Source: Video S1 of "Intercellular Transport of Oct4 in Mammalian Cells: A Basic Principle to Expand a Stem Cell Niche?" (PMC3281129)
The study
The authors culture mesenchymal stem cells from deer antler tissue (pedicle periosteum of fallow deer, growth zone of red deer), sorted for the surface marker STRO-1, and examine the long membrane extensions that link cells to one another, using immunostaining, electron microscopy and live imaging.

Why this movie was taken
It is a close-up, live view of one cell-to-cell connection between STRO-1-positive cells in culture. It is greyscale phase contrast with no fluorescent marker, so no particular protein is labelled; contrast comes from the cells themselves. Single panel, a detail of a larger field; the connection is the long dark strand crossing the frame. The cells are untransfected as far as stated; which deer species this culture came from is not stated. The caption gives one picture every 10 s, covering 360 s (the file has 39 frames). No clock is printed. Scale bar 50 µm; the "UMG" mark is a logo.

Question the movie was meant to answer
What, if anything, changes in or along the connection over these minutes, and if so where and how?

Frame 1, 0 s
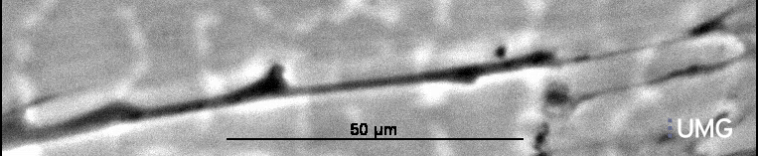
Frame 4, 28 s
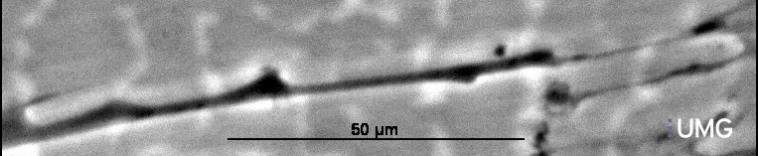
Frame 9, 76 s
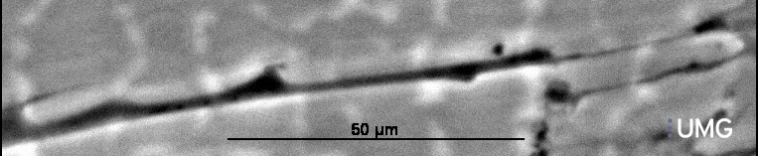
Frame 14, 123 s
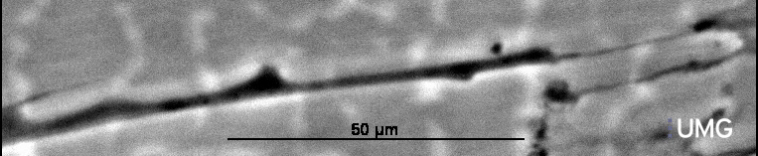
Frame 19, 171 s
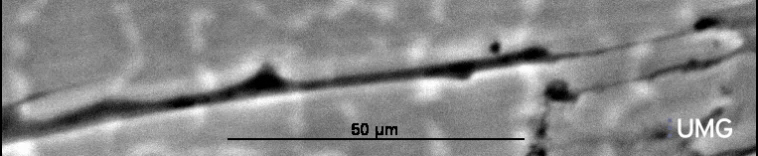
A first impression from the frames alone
A large dense package travels steadily, then stalls short of the swelling while smaller bodies move on. Seen: an elongated package about 3 µm long advances at about 0.07 µm/s, takes in a stationary dense spot around 95-104 s, then nearly stops after about 142 s for more than three minutes. Meanwhile a small spot ahead of it goes on to join the swelling's tail (171-227 s), and granules travel on the far side of the swelling. Known: organelles in cell bridges move in runs and pauses, and large cargo can jam in narrow processes. Inference: the bridge may sort cargo by size or attachment at this place, by a narrow lumen, a docking site or loss of motor engagement. Size-selective passage would limit what antler stem cells could exchange.

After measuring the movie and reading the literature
A large package in a cell bridge stalls
In one bridge between deer antler stem cells, one dark package several micrometres long glides steadily, nearly stops short of a swelling and does not resume while filmed, but smaller bodies in the same bridge also stop, so the movie does not show sorting by size.

What cannot be tested comes first: there is one package, one stall and one bridge, with no label or drug, and the only other video is a recoloured copy of frames 1-27 of this one (27 of 27 images). Cause is therefore inferred throughout.

The event itself is real. After removing a slow drift of the field, the dark package's midpoint advances about 8.4 µm in 14 frames. A two-line fit breaks at frame 16 for its rear, middle and front, and speed drops from 0.58 to 0.075 µm per frame; a dot beside the strand stays still and sharpness is steady by then. The package creeps about 1.5 µm more and does not resume by frame 39. On the way it overlaps a parked spot and becomes longer, from about 3 to about 5 µm. Whether they fuse is unknown.

Sorting by size does not follow. Three of three small bodies followed for at least seven frames also parked, one of them for 19 frames right ahead of where the package later stops. None was seen to pass the package or was followed through the swelling. The outline just ahead of the stop is 2.11 µm wide against 1.98 at the package, and thinner still, about 1.7, where granules run; the same measurement detects a bulge at 2.88. A coarser estimate was less clear, and light microscopy cannot see the lumen. One result favours a size effect: two of three granules beyond the swelling run over twice as fast as the package, while the third is slower.

The simplest account is stop-and-go transport, as known for mitochondria in lymphoma nanotubes (PMC11011538). A docking place before the swelling is possible, but rests on two or three bodies. A moving membrane dilatation, like those in Figure 6, is possible too, though the strand is not wider at the package.

The source paper reports one-way cargo movement with gradual slowing, and its Figure 5 follows a small granule; the parked package is visible there but unmarked. What is left as new is this single stop.

A practical point is the clock. Figure 5's labels 0 and 360 s match frames 20 and about 32, and Methods gives 30 s intervals, so frames are probably about 30 s apart, not 10 s. If so, the package runs at 0.019 µm/s, and the first reader's 0.07 µm/s, which fits its front on the caption clock, is about three times too fast.

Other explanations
1. SIZE SIEVE OR NARROW LUMEN (about 8%). For: the largest body stops while a small spot goes on, and two granules move faster. Against: outline is 2.11 µm just ahead of the stop and 1.98 µm at the package, while a known bulge is detected at 2.88; the small spot waited 19 frames; 0 small bodies were seen passing the package or followed through the swelling; 0 other large packages arrived. Needed tests: lumen width, more large bodies; neither can be run. The coarser estimate in a check allows a slight narrowing.

2. LOCAL DOCKING SITE for cargo of any size (about 12%). For: spot and package park next to each other, a third body parked at 181. Against: 2-3 bodies, and one far-side granule parks elsewhere, at 398-400, so parking is not special to this place.

3. MOVING MEMBRANE DILATATION ('gondola') or cytoplasmic wave (about 10%). For: Figure 6 shows dilatations filled with Oct4 fusion protein shifting slowly over 20-60 min; the package lengthens and fades. Against: the strand is not wider at the package (1.88-1.98 against 1.89-2.00 µm on the approach), though the method sees a true bulge.

4. BLOCKED BY THE SPOT AHEAD (about 3%). For: the front touches it at frames 15-16. Against: it leaves at about frame 20 and the package does not resume for 19 frames.

5. DRIFT OR FOCUS ARTEFACT (about 2%). Against: near-static registered dot, steady sharpness, near-eightfold speed change.

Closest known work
Nearest: PMC11011538 (opened, passages). Mitochondria in B-lymphoma nanotubes move discontinuously with frequent stopping phases, 28 nm/s, kinesin and myosin VI driving; dynein, myosins II and V suggested for docking. Same: run and stop in an intercellular bridge, similar speed on the 30 s clock. Differs: labelled mitochondria, other cell type. What is left as new: one larger, unlabelled package in an antler stem cell bridge, its overlap with a parked spot, and its stop short of a swelling.

PMC3281129 (source, opened): pooled slowing of cargo and slow gondolas; no individual stall described in what I read.

PMC4476149 (opened, part): brightfield granules moving both ways in endothelial nanotubes, mostly lipid droplets; no stall site in the part read.

PMC6334941 (opened, passages): theory of strongly reduced mobility for bodies larger than a membrane tube; applies to tubes narrower than the cargo, which is not seen here.

PMC3908945 (opened, passages): doubling lysosome diameter left active transport unaffected; cell body, not a bridge.

Abstract only: PMC5581344, myosin-V stalls kinesin cargo in neurons; PMC6823667, review of crowding and stalled organelles in axons.

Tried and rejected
Matching S2 by a fixed dark mask failed because brightness changes early; colour-to-grey regression matched 27 of 27. The swelling's left edge jumped between 219 and 246 as spots joined it and was dropped; its right edge was used. Automatic linking of the lead granule failed on a fixed mark near 320, so the a check peaks were linked by eye. First width estimate was pixel-limited; it was repeated sub-pixel with a bulge control. Drift, focus and the spot ahead were tested as causes and rejected. The tiny text in the corner of S2 is not legible as a clock. Figure panels could not be loaded as pixels, so matching to Figure 5 used arrow positions and tip shape. Seven literature searches found no described size-selective stall in a stem cell bridge; that is a limited search.

